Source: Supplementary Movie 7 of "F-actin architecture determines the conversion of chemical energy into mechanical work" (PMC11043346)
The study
There are no cells. The authors enclose purified actin, with or without skeletal muscle myosin II and other actin-binding proteins, in lipid-covered water-in-oil droplets. They film the actin network while measuring ATP consumption with an NADH-coupled enzyme assay.

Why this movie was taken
It is the myosin-free control for the crosslinker experiments. All droplets contain 6 µM actin and no myosin. Four columns, labelled in the frames: without crosslinker, fascin (1 µM), fimbrin (1 µM) and α-actinin (0.7 µM). Fascin bundles filaments with the same polarity; fimbrin bundles filaments of mixed polarity; α-actinin is a crosslinker with wider filament spacing. Top row: actin (red, part of it rhodamine-labelled). Bottom row: NADH fluorescence (white) from the same assay; it dims as NADH is oxidised, one NADH for each ADP converted back to ATP. Spinning-disk confocal for actin. Printed clock 0 to 20 min, 21 frames, so about 1 min per frame. Scale bars 10 µm; their drawn length differs between columns.

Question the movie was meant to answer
Without myosin, how do the actin network and the NADH signal behave over time with each crosslinker and with none?

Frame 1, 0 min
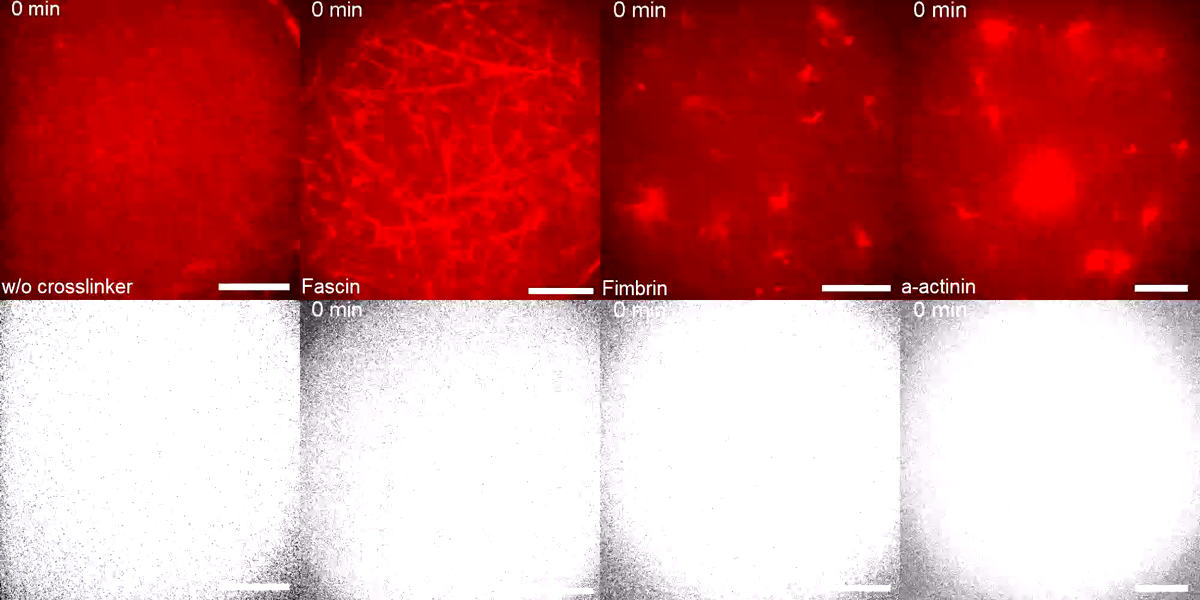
Each droplet is a cell-sized compartment in which purified actin assembles from ATP-bound monomers. Filament subunits hydrolyse that ATP soon after they are incorporated, but the ADP stays in the filament until the subunit leaves and exchanges its nucleotide. The coupled enzymes then turn the freed ADP back into ATP and oxidise one NADH each time. Without myosin there is no motor to pull on filaments or burn ATP in cycles, so any loss of NADH signal should reflect slow actin turnover plus assay background and bleaching. The experiment asks whether crosslinkers alone can reorganise or contract the network, or raise ATP use.

Crosslinker identity has already set the architecture at 0 min. Without crosslinker, actin is nearly uniform, as expected for filaments too thin and dense to resolve singly. Fascin has gathered filaments into long, fairly straight bundles that cross the droplet. With fimbrin, actin sits in scattered, small, irregular clusters over a diffuse background. α-actinin gives similar clusters plus one rounded mass about 12 µm wide; as no motor is present, this probably formed by crosslinking during assembly rather than by contraction.

NADH is abundant in all four droplets, but the display is saturated through their centres, so small early losses would be hidden and columns cannot be ranked.

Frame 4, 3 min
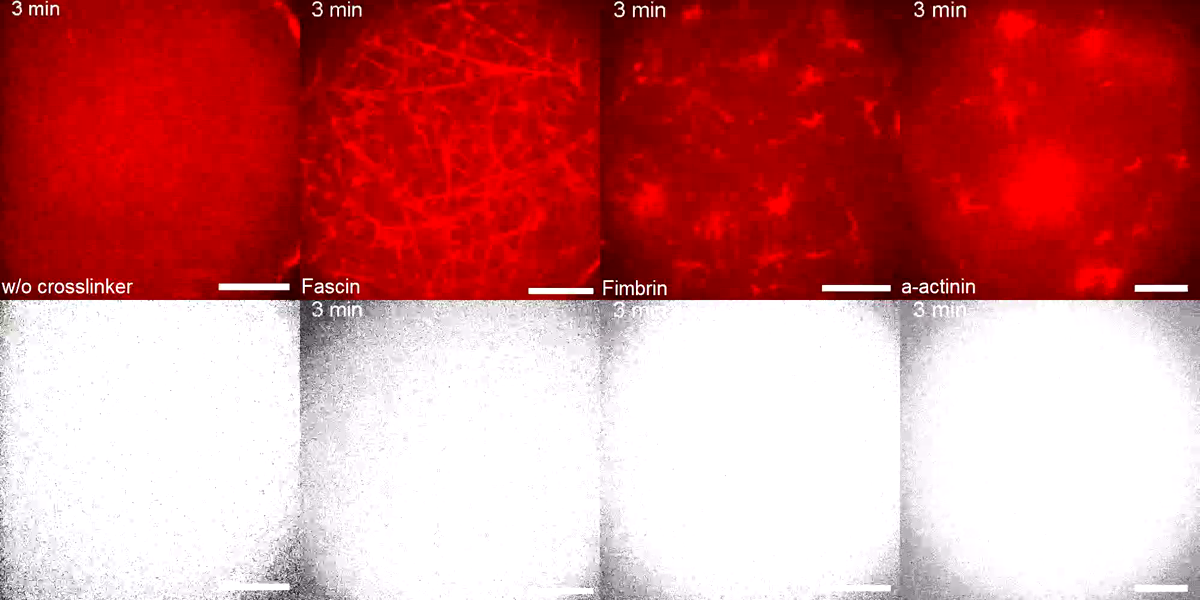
Without a motor, crosslinkers bind and rearrange actin locally but do not pull the network inward. The fascin bundles keep the same layout, as expected for stiff bundles held in a crowded mesh, and actin without crosslinker stays uniform while its signal rises slightly, from late assembly or a small focus change.

Fimbrin shows the clearest change in structure: by 2 min, short streaks and extra small clusters have appeared between the original ones, which shift by less than 1 µm on average. Filaments are probably still being captured into bundles, although clusters drifting into the focal plane would look similar. In the α-actinin droplet, the small clusters move 2 to 3 µm, mostly in the first two minutes, and most of this is one shared turn of about 6° around the droplet. The distances between them change by only about 2%, so the network is being carried round, probably by flow or rolling of the droplet, rather than contracting. The large mass becomes broader and softer-edged, from about 12 to 15 µm, the opposite of compaction; loose actin may be joining its edge, or its height relative to the focal plane may have changed.

NADH shows no clear loss in any droplet, which fits slow ATP use, but the saturated centres still cannot exclude a small drop.

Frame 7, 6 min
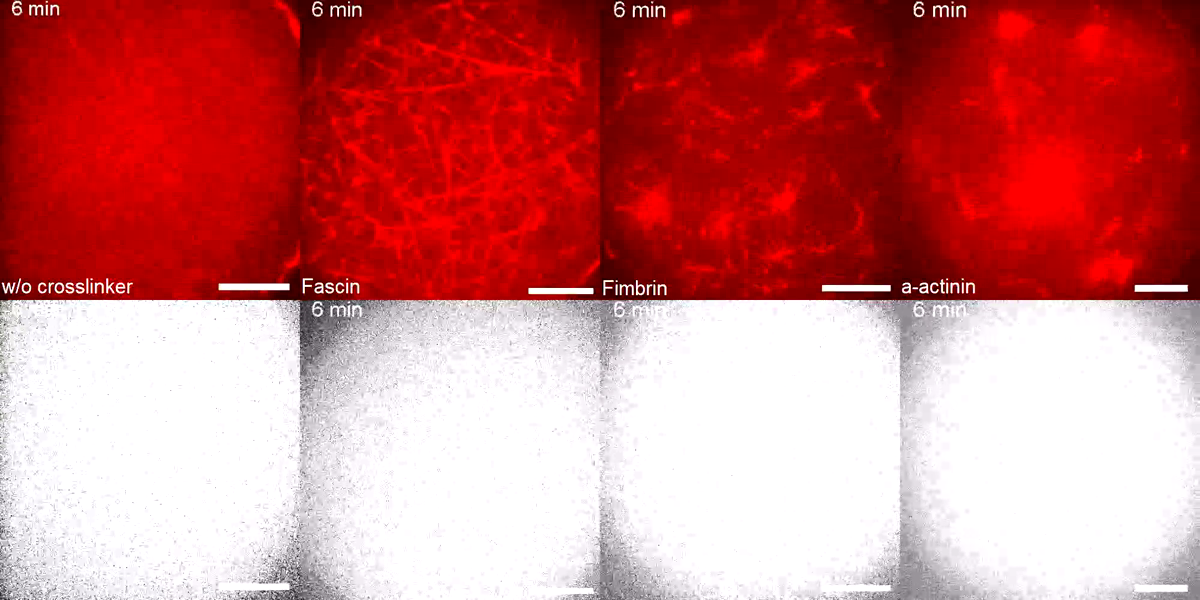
Fimbrin is still gathering filaments locally, but the network is not contracting. Short arms become clearer around several clusters, giving a more star-like look, and a curved bundle near one side of the droplet becomes distinct from about 4 min. Binding between filaments that meet by diffusion could produce this without ATP-driven force, though small focus changes may contribute. Between 3 and 4 min the fimbrin clusters also turn together by about 4°, keeping their spacing, so the network moves as a connected whole; flow or rolling of the droplet is the likely cause.

The fascin bundles keep their layout, suggesting that the network is mechanically trapped, and actin without crosslinker remains nearly uniform. In the α-actinin droplet, small clusters turn part of the way back and change shape slightly, while the large mass widens further to about 16 µm and does not draw them in, which supports crosslinking without contraction.

NADH signal may be starting to fall slowly. The unsaturated rims are a few percent dimmer with fimbrin, α-actinin and fascin, and scarcely changed without crosslinker. The change is small and could include bleaching or compression, so it does not yet show that any crosslinker raises ATP use.

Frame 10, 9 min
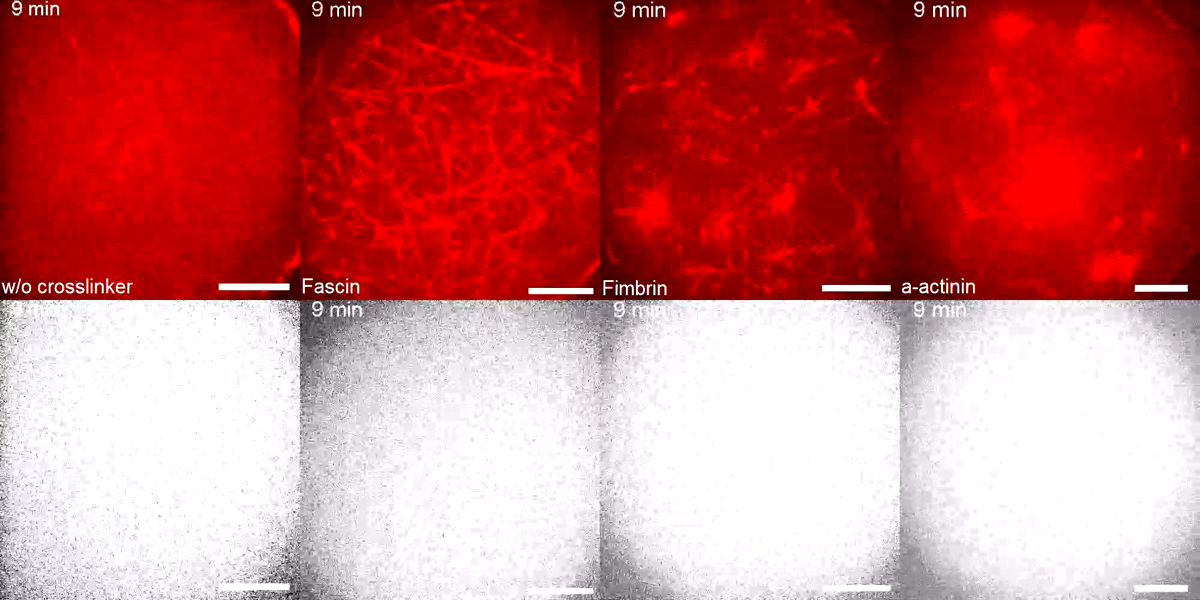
NADH signal is now falling slowly in all four droplets, even though no motor is present and the actin networks hardly move. The unsaturated rims dim by about 3 to 6% from 6 to 9 min. In the fascin droplet nearly all of the change comes as one drop between 7 and 8 min, with little before or after. Steady subunit turnover would not consume NADH in one abrupt minute, so this drop is better read as a change in illumination or display, and it does not show faster ATP use with fascin. The grey at the rims is also not a wave of ATP use starting at the edge: NADH should diffuse across a droplet this size within seconds, so the whole pool falls together and the dimmer periphery drops below saturation first. Slow subunit turnover, enzyme background and bleaching could all contribute.

The fascin bundles keep their layout, and actin without crosslinker stays uniform. Fimbrin clusters turn together by about another degree with few new arms. The middle of the curved bundle fades while its two ends become clearer, so bundles are still rearranging or tilting through the focal plane. The α-actinin mass still does not compact; its edge looks softer and it now spans about 17 µm.

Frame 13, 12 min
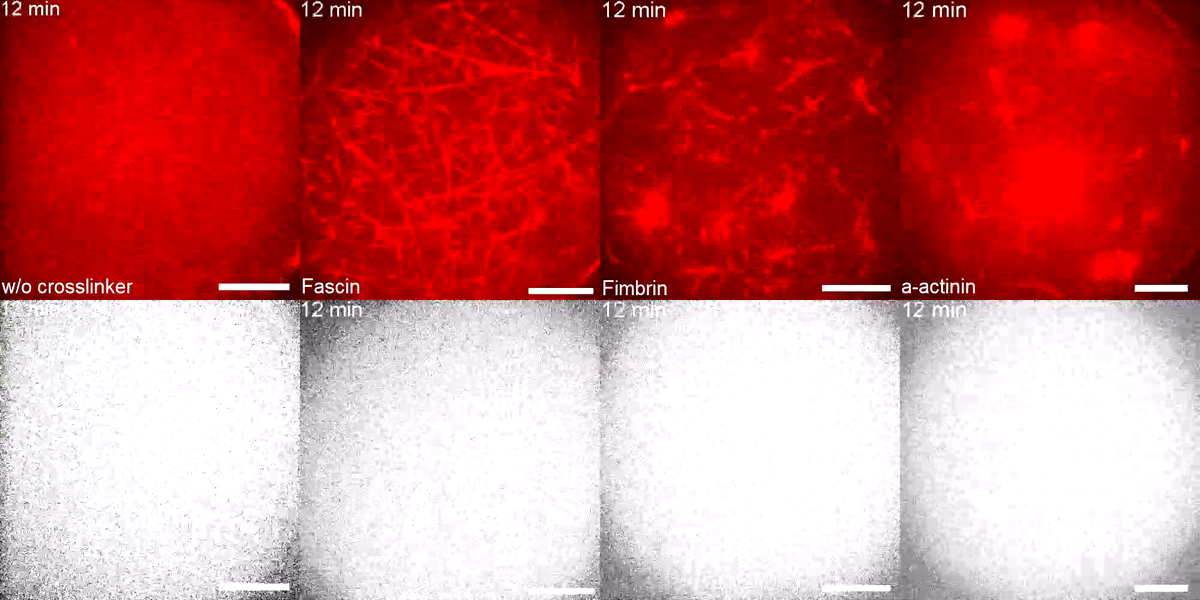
The actin networks are now close to mechanically arrested, as expected when passive crosslinks hold filaments and no motor pulls on them. The long fascin bundles keep the same crossings from 9 to 12 min, and actin without crosslinker stays uniform. Fimbrin clusters keep their positions and arms, while the middle of the curved bundle near one side fades further and leaves a short upper piece and a brighter clump at its lower end; it may be breaking and regathering or tilting out of focus. The α-actinin mass neither shrinks nor draws in its neighbours, although a faint streak beside it becomes less distinct.

NADH signal declines only slightly without crosslinker and with α-actinin, and hardly at all with fimbrin. In the fascin droplet it jumps back up between 10 and 11 min, undoing most of the drop seen at 8 min. The coupled assay oxidises NADH and does not remake it, so this brightening cannot be ATP use running backwards and must come from illumination, focus or display. The rate of NADH use therefore cannot be read from single minutes in that droplet. Crosslinking clearly does not trigger a rapid burst of ATP use here.

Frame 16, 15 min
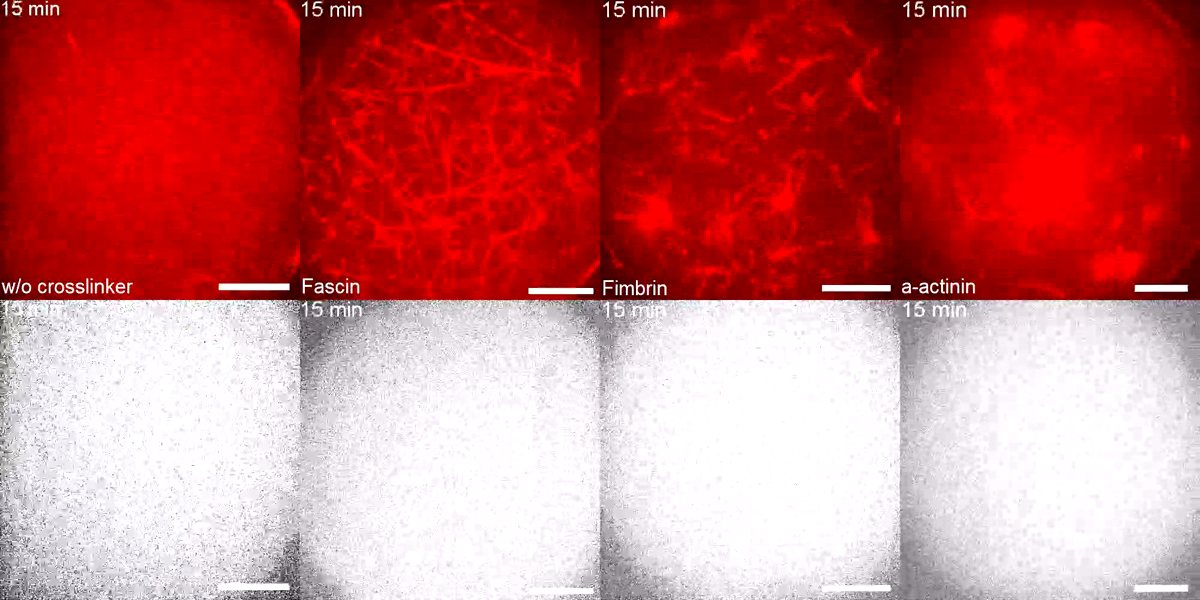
NADH signal is still falling slowly, most clearly in the droplets without crosslinker and with α-actinin: the area below saturation grows from about a third to just over half of each between 12 and 15 min. A crosslinker is therefore not needed for the decline. Filament subunits leaving and exchanging ADP for ATP probably contribute, along with enzyme background and bleaching, which this movie cannot separate. Fimbrin changes little and fascin not at all. Different starting brightness and saturation could produce that order, so it is not a ranking of ATP use.

Fimbrin is the only network that visibly rearranges. Between 13 and 14 min its clusters turn together by about 1.5° and separate slightly rather than drawing inward, a thin curved bundle appears above one large cluster, and the former curved bundle ends as a dense clump. Flow or slight rolling of the droplet, carrying new parts of the network into focus, could explain the sudden step, so new bundling is uncertain. Fascin bundles keep their crossings, the α-actinin mass stays broad and soft-edged without drawing in its neighbours, and uncrosslinked actin remains nearly uniform. Slow subunit exchange could continue inside such static networks, because it replaces subunits without pulling on filaments.

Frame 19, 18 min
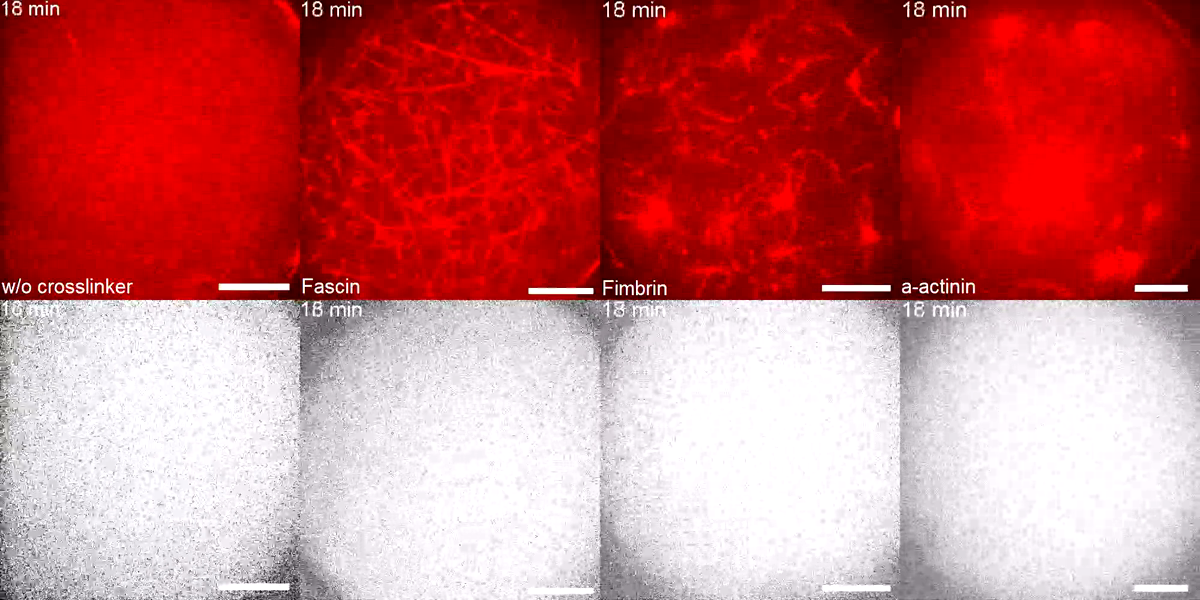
NADH signal keeps falling slowly, now most steadily in the droplets without crosslinker and with fimbrin, where the grey area grows each minute from 15 to 18 min. In fimbrin it spreads from about a quarter to a third of the droplet. The α-actinin droplet hardly changes. The fascin droplet holds level until 16 min and then drops in one step at 17 min, much like the reversible step it showed earlier, so this is probably illumination or display rather than a burst of ATP use. Because NADH mixes across the droplet within seconds, the lopsided grey zone there probably reflects uneven illumination or droplet depth. The droplet that appears to lead has changed between intervals, which supports reading this as a slow, shared decline crossing the saturation limit at different times. Bleaching could still contribute.

The actin does nothing to match this loss. Fascin bundles keep their crossings, uncrosslinked actin stays uniform, and the α-actinin mass does not compact. Fimbrin clusters hold their places while the thin curved bundle above one large cluster becomes clearer, probably from small focus shifts, thermal motion or further filament capture, since no motor is present.

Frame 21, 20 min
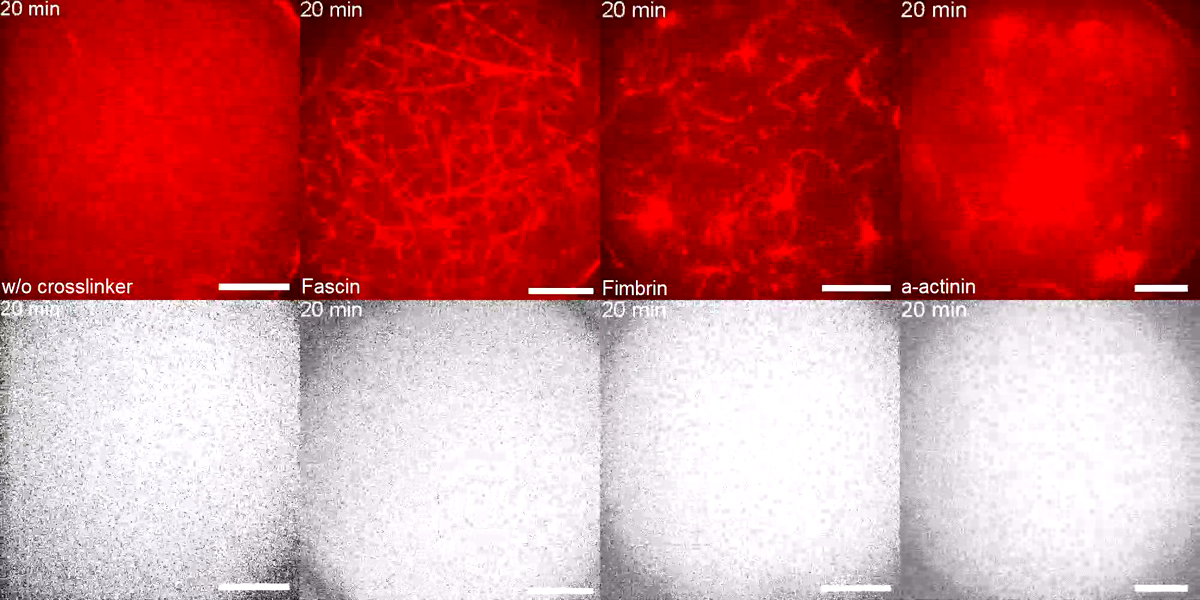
The droplets end the movie with the same kinds of architecture that were present in the first few minutes, so passive crosslinking sets the architecture here but does not contract it. From 18 to 20 min the fascin bundles keep their crossings, the fimbrin clusters and their arms stay in place, and actin without crosslinker remains uniform. The α-actinin mass still does not compact and is about 18 µm wide. Filaments are probably held by crosslinks and crowding, with no motor to slide them.

NADH signal continues to fall slightly. The area below saturation grows in all four droplets over these two minutes, most without crosslinker, where it reaches about 80%, and least with fascin. All four still hold abundant NADH, consistent with slow ATP use from actin turnover and background, but saturation prevents ranking the crosslinkers.

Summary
Purified actin in each droplet assembles into filaments, and the crosslinker decides how they are grouped. With no motor, ADP should be released mainly by slow subunit turnover. The coupled enzymes would convert it back to ATP, oxidising NADH.

The architectures were already distinct at 0 min: uniform actin without crosslinker, long straight bundles with fascin, scattered clusters with fimbrin, and clusters plus one rounded mass with α-actinin. Fimbrin rearranged most. New streaks appeared by 2 min, arms made the clusters star-like by 6 min, and a further step at 14 min brought in a new curved bundle. The α-actinin mass widened from about 12 to 16 µm by 6 min and 18 µm by 20 min. Fimbrin and α-actinin clusters also turned as a group by several degrees while their spacing changed by only about 3%. Fascin bundles kept their crossings for 20 min, and uncrosslinked actin stayed uniform.

NADH fluorescence declined slowly in all four droplets. The bright centres were saturated at 0 min, but by 20 min grey had spread inward in each, least with fimbrin. The fascin droplet dropped at 8 min, recovered at 11 min and dropped again at 17 min, which ATP use cannot explain. Crosslinks and crowding probably held the networks together.

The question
Without myosin, no network contracted, with or without crosslinker. The movie answers this part clearly for the droplets shown: at 0, 6 and 20 min fascin bundles keep their layout, fimbrin clusters gain arms and end slightly further apart, and the α-actinin mass does not shrink.

The NADH part is answered only partly. Comparing 0, 12 and 20 min shows a slow decline in all four droplets, including the one without crosslinker, with abundant signal left. In the matching myosin droplets (Supplementary Movie 5) the centres dim far more by 20 min and are nearly dark without crosslinker and with fascin, so the motor accounts for most ATP use there. Saturation, different starting brightness and the fascin steps prevent measuring rates or ranking crosslinkers, and one droplet per condition leaves variability unknown.

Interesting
1. Fimbrin clusters gain arms and thin, curved bundles while fascin bundles stay fixed. Fimbrin may keep capturing diffusing filaments into flexible bundles. I am moderately sure the network changes, less sure why, because it also turns within the droplet and focus shifts could contribute. Z-stacks over time, with labelled fimbrin and bleaching recovery, would test this.

2. The rounded α-actinin mass spreads and softens while nearby clusters blur. Loosely bound filaments might be exchanging with the surrounding mesh, or the mass might be leaving focus. Confidence is low, because the overall actin signal in that droplet also rises. Three-dimensional imaging, bleaching part of the mass and varying α-actinin concentration would separate these.

3. NADH falls while fascin bundles and uncrosslinked actin look static. Subunit turnover could use ATP without visible movement. In Supplementary Movie 1 a droplet without actin or myosin also dims at its rim, by about a third in displayed brightness, but its centre stays saturated, whereas the actin-only centre falls below saturation. Background or bleaching is therefore real, and actin may add to it. I am fairly sure of the decline, but not of how much is turnover. Phalloidin-stabilised actin, an actin-free droplet and a bleaching control, all imaged below saturation, would show this.

